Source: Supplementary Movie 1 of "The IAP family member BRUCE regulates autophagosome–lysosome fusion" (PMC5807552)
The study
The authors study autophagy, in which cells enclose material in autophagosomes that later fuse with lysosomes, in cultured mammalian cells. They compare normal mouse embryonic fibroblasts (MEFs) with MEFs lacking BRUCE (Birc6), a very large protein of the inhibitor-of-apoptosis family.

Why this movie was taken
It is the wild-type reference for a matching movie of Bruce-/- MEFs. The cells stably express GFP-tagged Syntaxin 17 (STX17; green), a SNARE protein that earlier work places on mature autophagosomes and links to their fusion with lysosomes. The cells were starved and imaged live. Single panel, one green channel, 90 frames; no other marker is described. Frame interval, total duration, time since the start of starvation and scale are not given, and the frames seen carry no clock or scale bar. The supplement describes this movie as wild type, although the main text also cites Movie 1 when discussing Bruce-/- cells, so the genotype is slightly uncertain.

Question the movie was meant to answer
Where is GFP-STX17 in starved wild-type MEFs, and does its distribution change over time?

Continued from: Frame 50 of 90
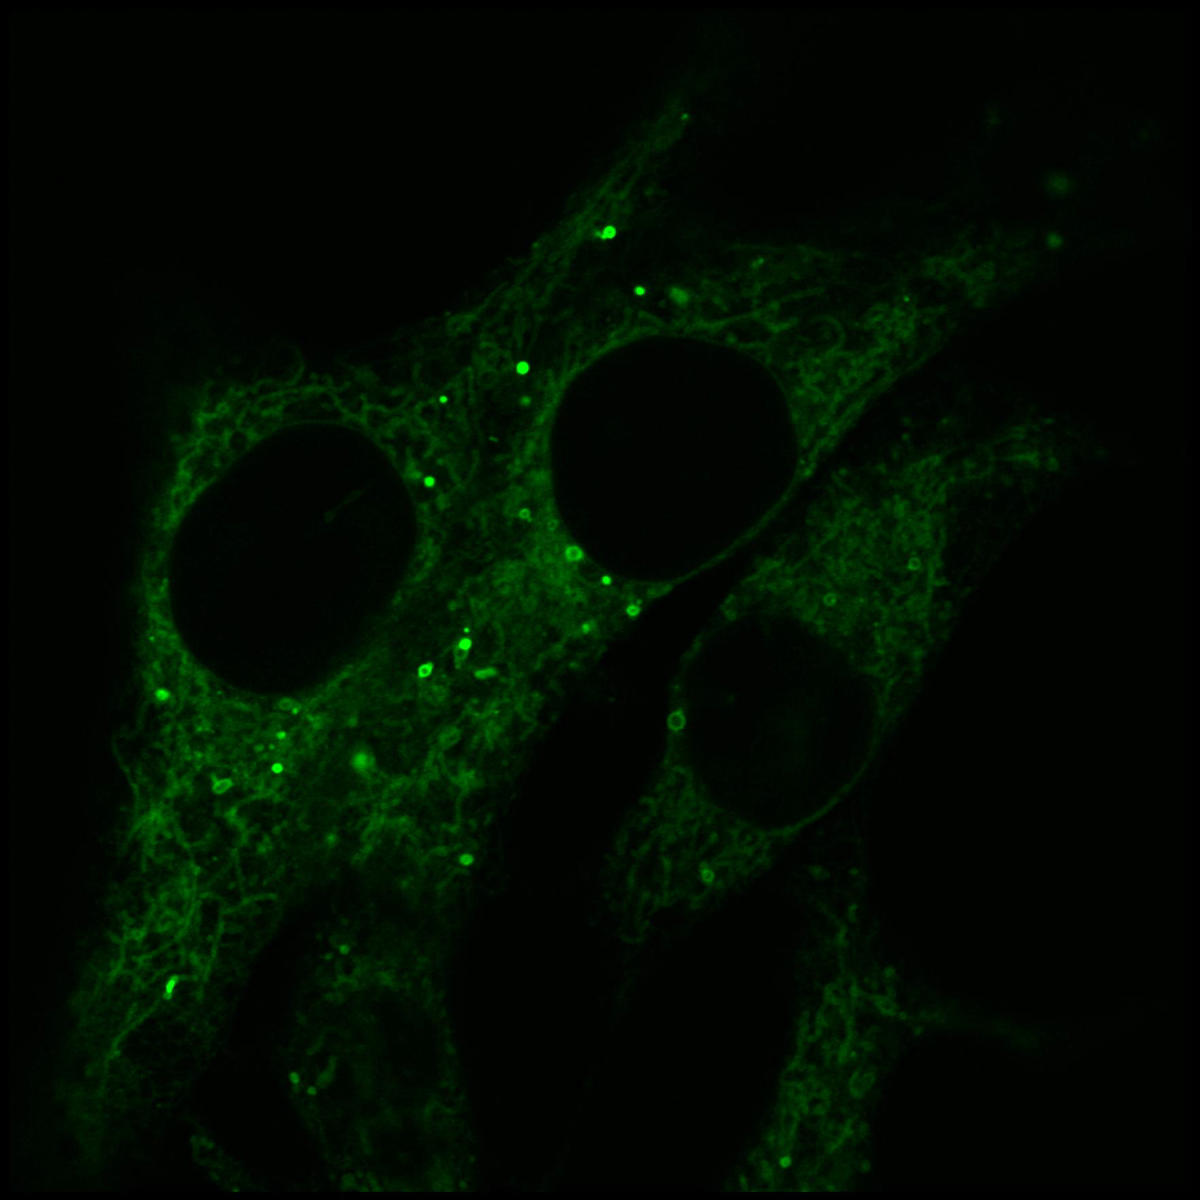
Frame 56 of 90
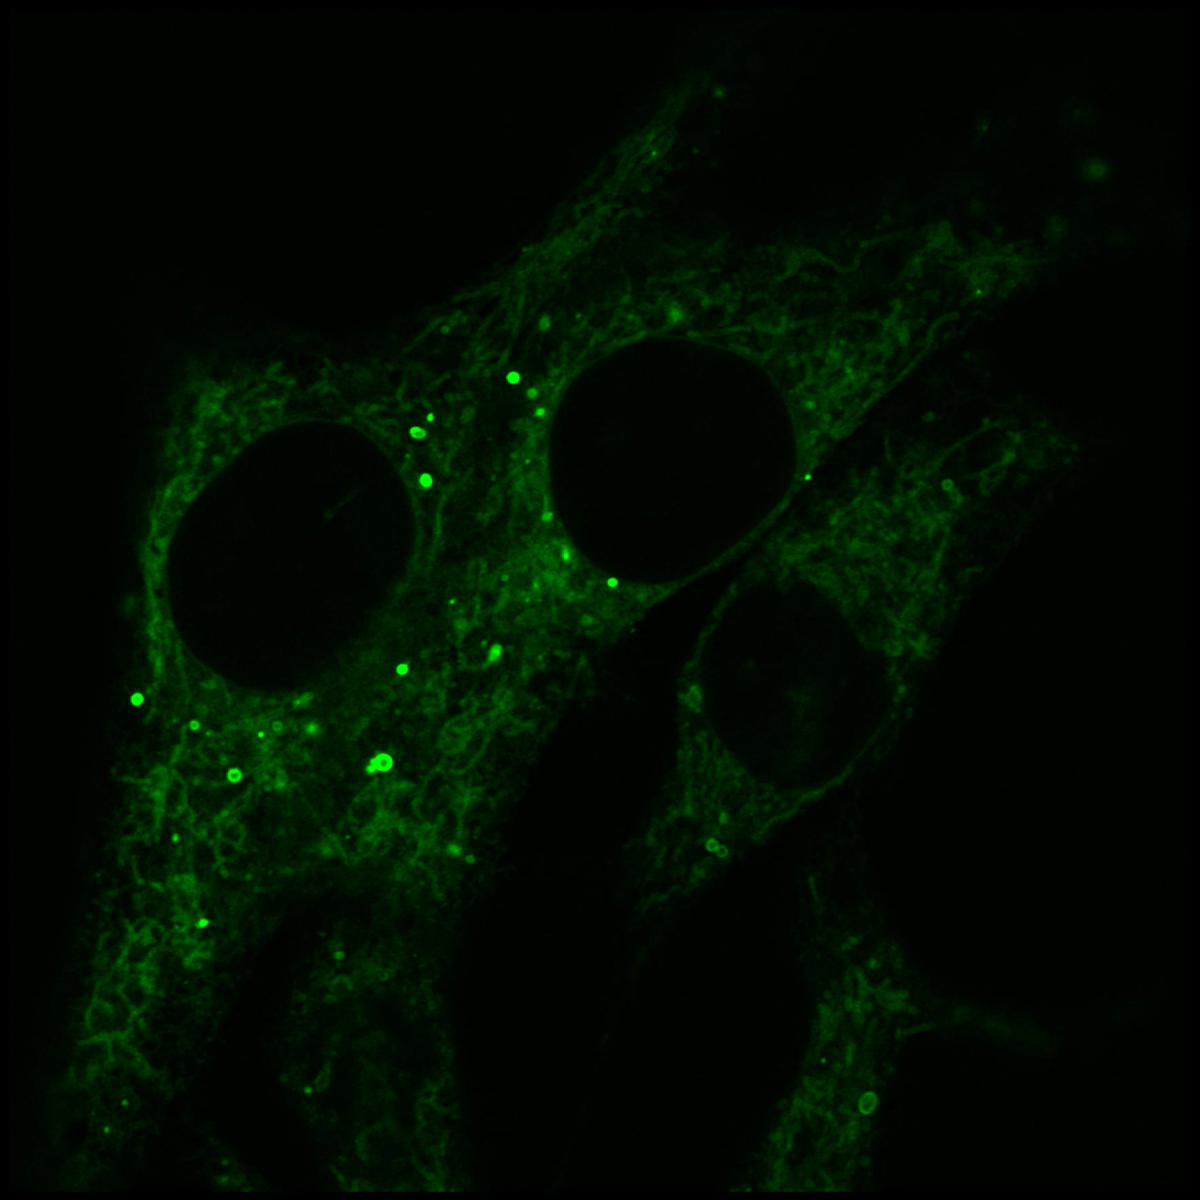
The starved binucleate cell keeps passing vesicles through the STX17 stage, with one lost from view while others stay marked. The ring at the lower edge of the upper nucleus, which brightened earlier, dims, gains a small bright neighbour and gives way to an elongated spot and then a small smudge. A bright dot beside it on the same nuclear edge stays sharp, so a general focus shift is unlikely. STX17 leaving a fused autolysosome would fit, but this vesicle had already dropped out of view and returned once, so movement in depth fits as well, and the last smudge may be the neighbour rather than the shrunken ring.

The second body below the left nucleus, blurred at frame 50, sharpens into a solid disc and then a thick ring, so it moved into focus rather than gaining label. Small bright dots now touch it in changing positions, probably vesicles tethering to it or passing close by. Farther left, a flattened, angular ring becomes compact and round, suggesting its membrane is deformable.

Between the nuclei, a rod-shaped vesicle brightens and then disappears. The large ring in the lower-right cell fades beside its shifting nucleus, while two small rings pair below. In the cell beneath, a faint oval becomes a clear ring, through recruitment or movement into focus.

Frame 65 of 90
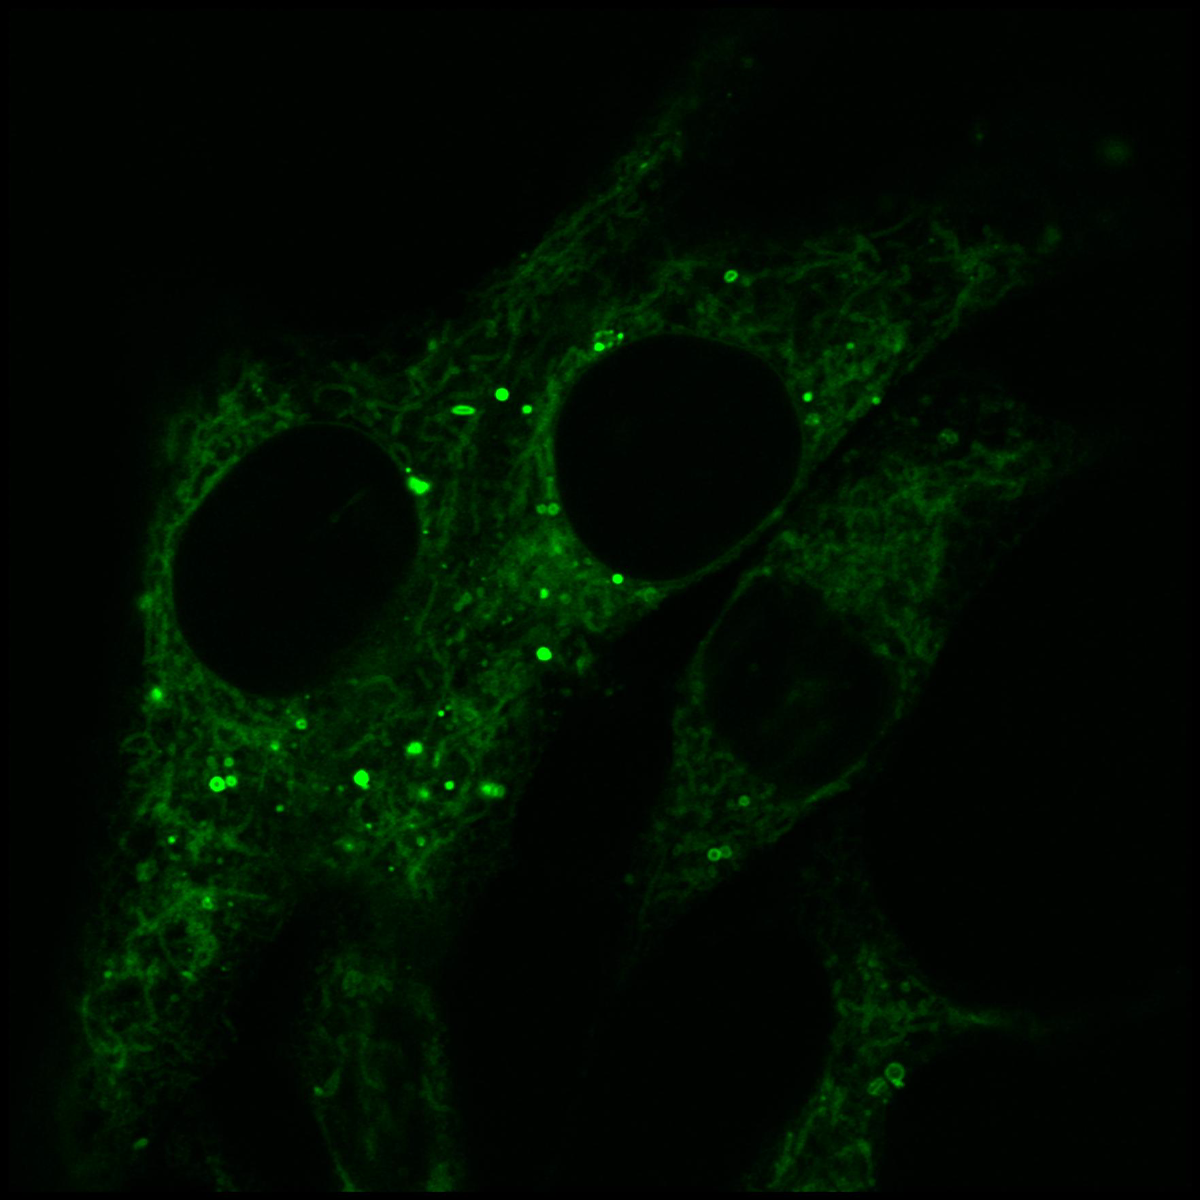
The starved binucleate cell is still bringing vesicles into the STX17-positive stage, and their contacts look more like tethering than merging. Below the left nucleus, small bright vesicles crowd into an irregular group beside the thick-ringed body, then separate into distinct dots and rings. That body looks solid for most of the interval, perhaps because it is now seen through its cap. Farther left, the compact round ring also ends with two small vesicles touching it. Without a lysosome marker, brief docking and chance crowding remain possible.

Between the nuclei, a faint elongated vesicle brightens into a flattened ring while a round neighbour stays bright, which fits progressive STX17 recruitment, though tilting or a small rise in focus could contribute. Its shape might reflect elongated cargo or a slack membrane. Along the left nucleus, small and blurred bodies already line the envelope; at the end a round ring near them disappears just as one of these blurs becomes a bright, irregular clump, probably several vesicles pressed together, with the ring perhaps among them.

The dot on the lower edge of the upper nucleus keeps its label throughout, so STX17 residence varies between vesicles. The lower-right cell still shows few rings, while small vesicles join a ring in the cell beneath. The tubular reserve persists.

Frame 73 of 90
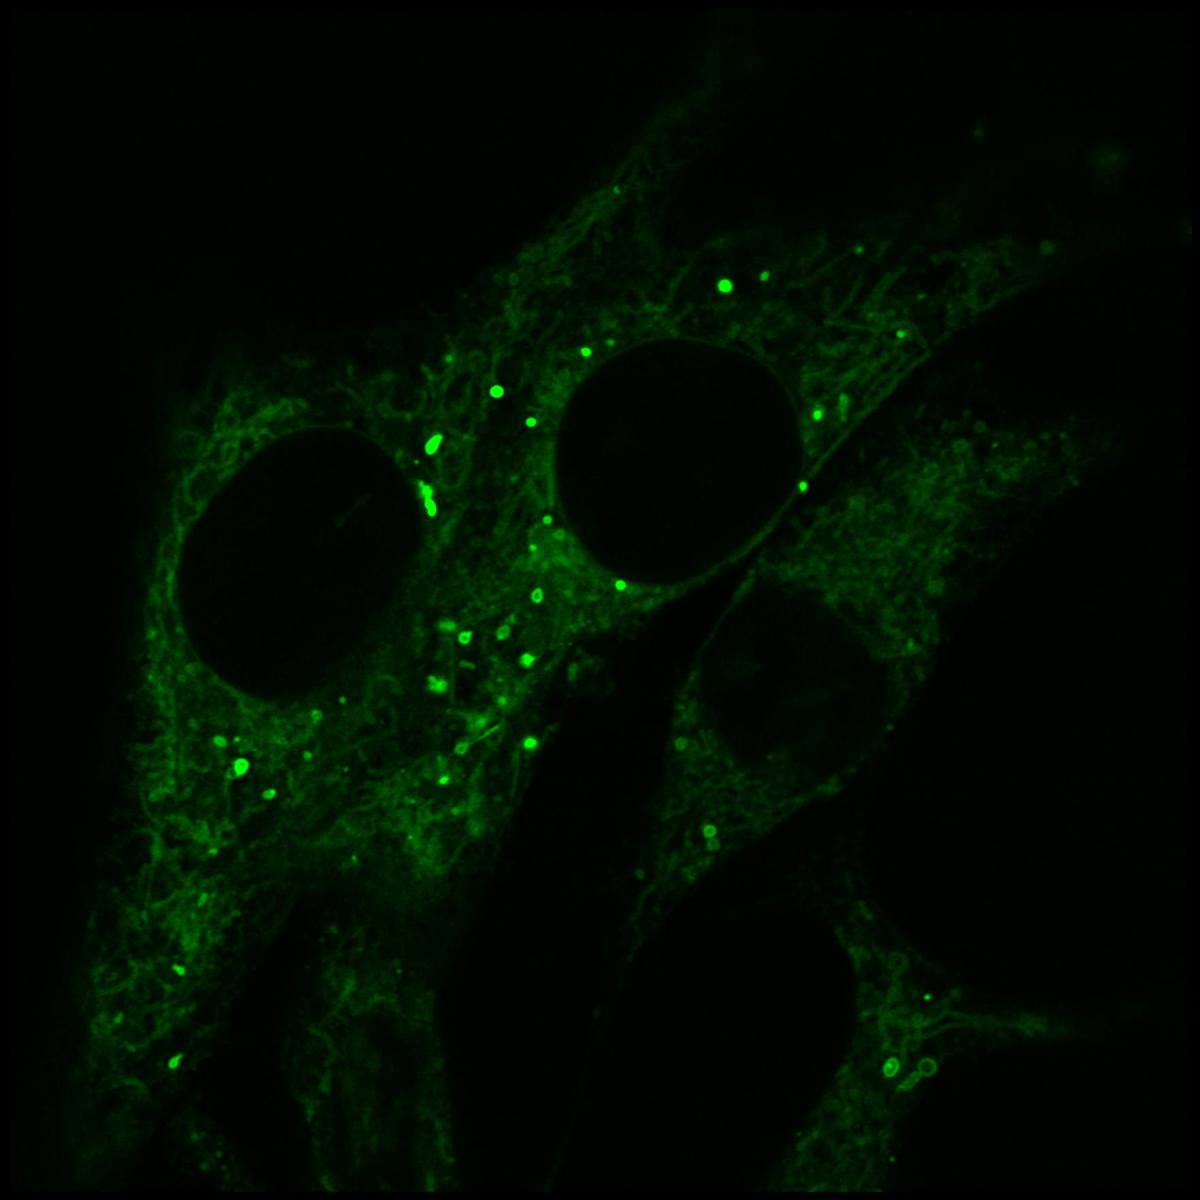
The starved binucleate cell is moving labelled vesicles as well as making or delivering new ones. The flattened ring between its nuclei leaves its round neighbour, turns lengthwise and shifts toward the left nucleus over about three frames, by roughly a sixth of that nucleus's width, then stays there looking more solid, still short of the envelope. A shift followed by a stop could be motor transport along a microtubule and then tethering, although a passive drift cannot be excluded over so short a path. Its bright signal survives the trip, so vesicles can travel while still holding STX17. The clump on the nuclear envelope itself stretches into a short chain of lobes that never visibly fuse, supporting the earlier view of several vesicles pressed together.

Small rings also gather again between the nuclei, through recruitment or arrival. Below the left nucleus, the large body that earlier gathered a crowd disappears within one view, leaving only small dots, which suggests departure or a change of depth rather than gradual STX17 release. The round vesicle farther left keeps its label, and its two satellites press on until they are no longer distinct; fusion, overlap and separation all remain possible. The dot under the upper nucleus also persists, so loss of label is not synchronized. In the lower-right cell, a small pair of rings remains, and the tubular reserve is not visibly depleted.

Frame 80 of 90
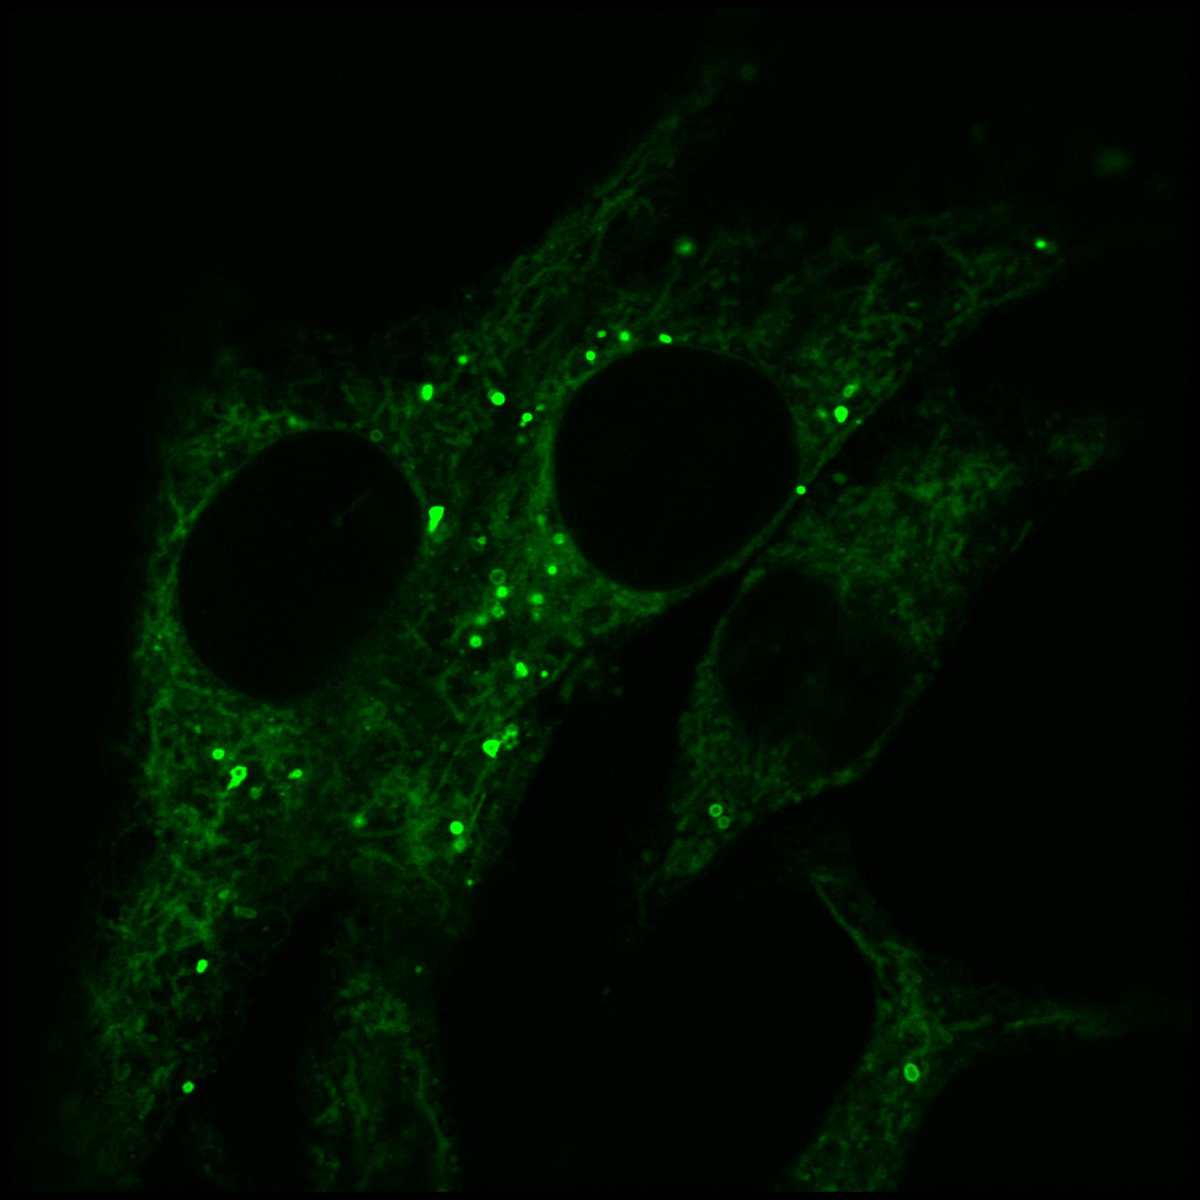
The starved binucleate cell keeps its STX17 vesicles in tight but changing contact, and one long-labelled vesicle drops out of view. Against the left nucleus, the lobed chain gives way to one compact body, then stretches into a pear shape with a tail. That fits soft, tethered vesicles pressed together and pulled apart, though partial merging, or the loss of one lobe, is possible; scan-line striping at frames 74 to 77 makes exact outlines uncertain just as the chain shortens. The round body below the same nucleus likewise gains a small attached ring and ends teardrop-shaped, still labelled.

The dot under the upper nucleus, which earlier notes found so persistent, vanishes, returns at full brightness in the same place one view later, then is gone, while a dot farther along that nuclear edge stays. That flicker points to movement in depth more than to STX17 release, which should not reverse so quickly. Several small vesicles now line the opposite side of that nucleus, and rings regroup between the nuclei.

In the cell beneath, a bright vesicle remains while the ring beside it is lost, by fusion, release or departure. The lower-right cell keeps its small pair, and the tubular reserve persists.

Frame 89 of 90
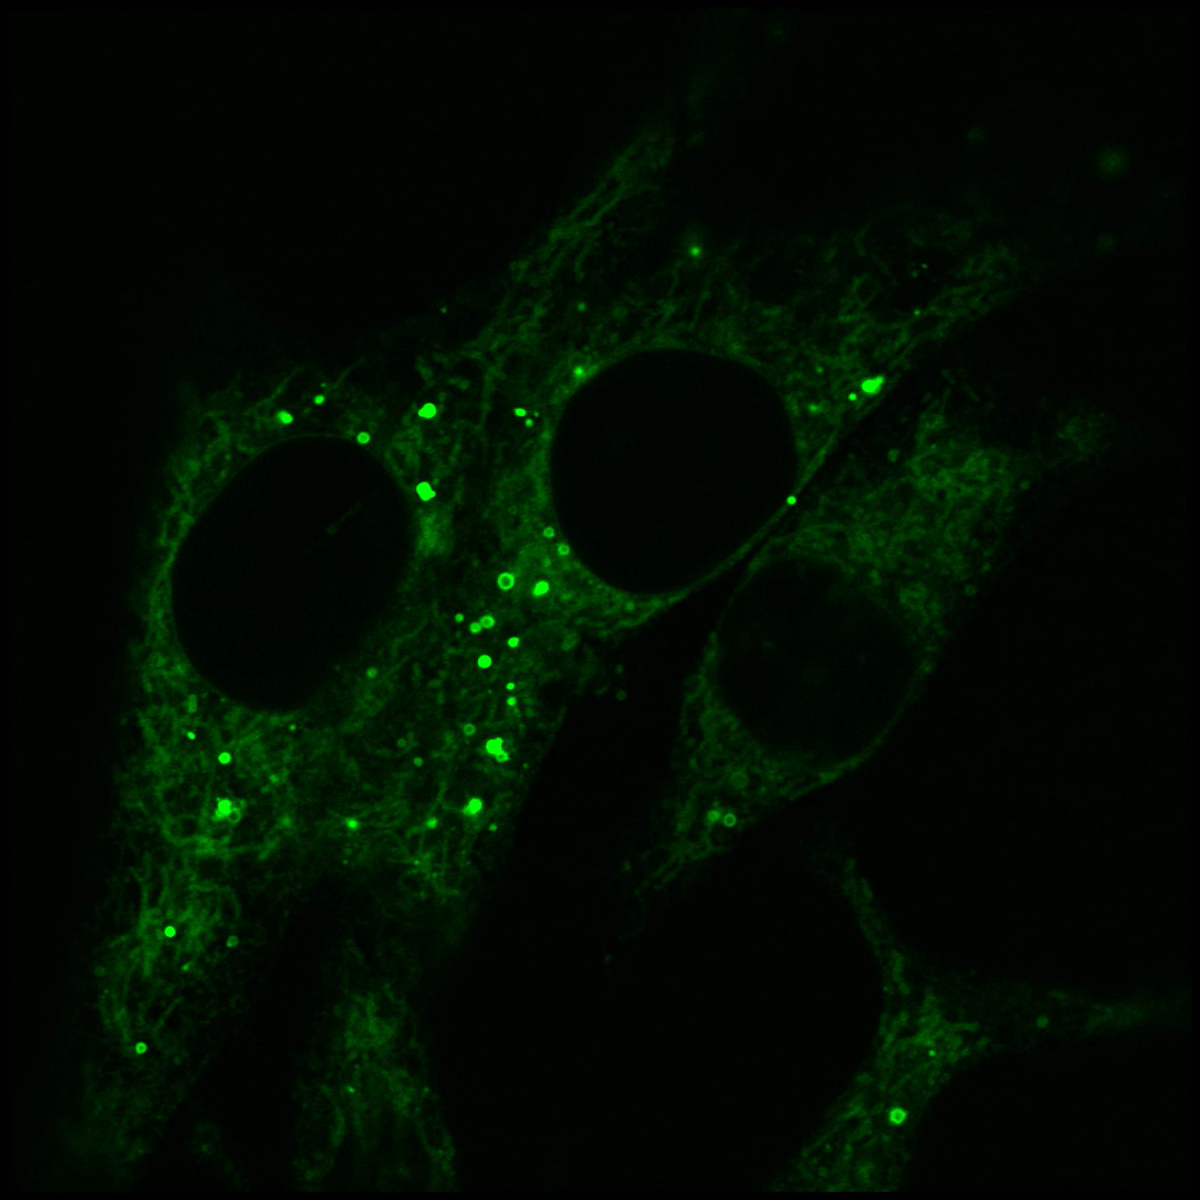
The starved binucleate cell is still recruiting STX17 to new vesicles near the end of the movie. The clearest case is a faint ring on the upper edge of the left nucleus, whose signal more than doubles, rising almost view by view while it stays in place. Its stable position beside an equally sharp nuclear rim favours STX17 loading over arrival, though a slight rise into focus is possible. Between the nuclei, a dim ring gives way to a larger, brighter one, but crowding there makes its identity uncertain.

The pear-shaped body on the left nucleus shortens into two compact lobes, again fitting vesicles pressed together rather than merged, and the reticular signal just below it thickens into a bright patch, perhaps ER or mitochondria gathering at the same place. Below that nucleus, the long-labelled teardrop body breaks into separate dots and rings within one view, supporting tethering, and a bright body with an attached ring is there at the end. The row of vesicles beyond the upper nucleus blurs and disperses. A bright dot shows under that nucleus again for a few views; it may be the one lost earlier returning in depth, or another vesicle.

The lower-right cell keeps its pair and gains a larger, dim ring beside it. With the tubular reserve still present, STX17 has shown continuing, unsynchronized turnover on vesicles rather than wholesale relocation; fusion itself remains unproven.

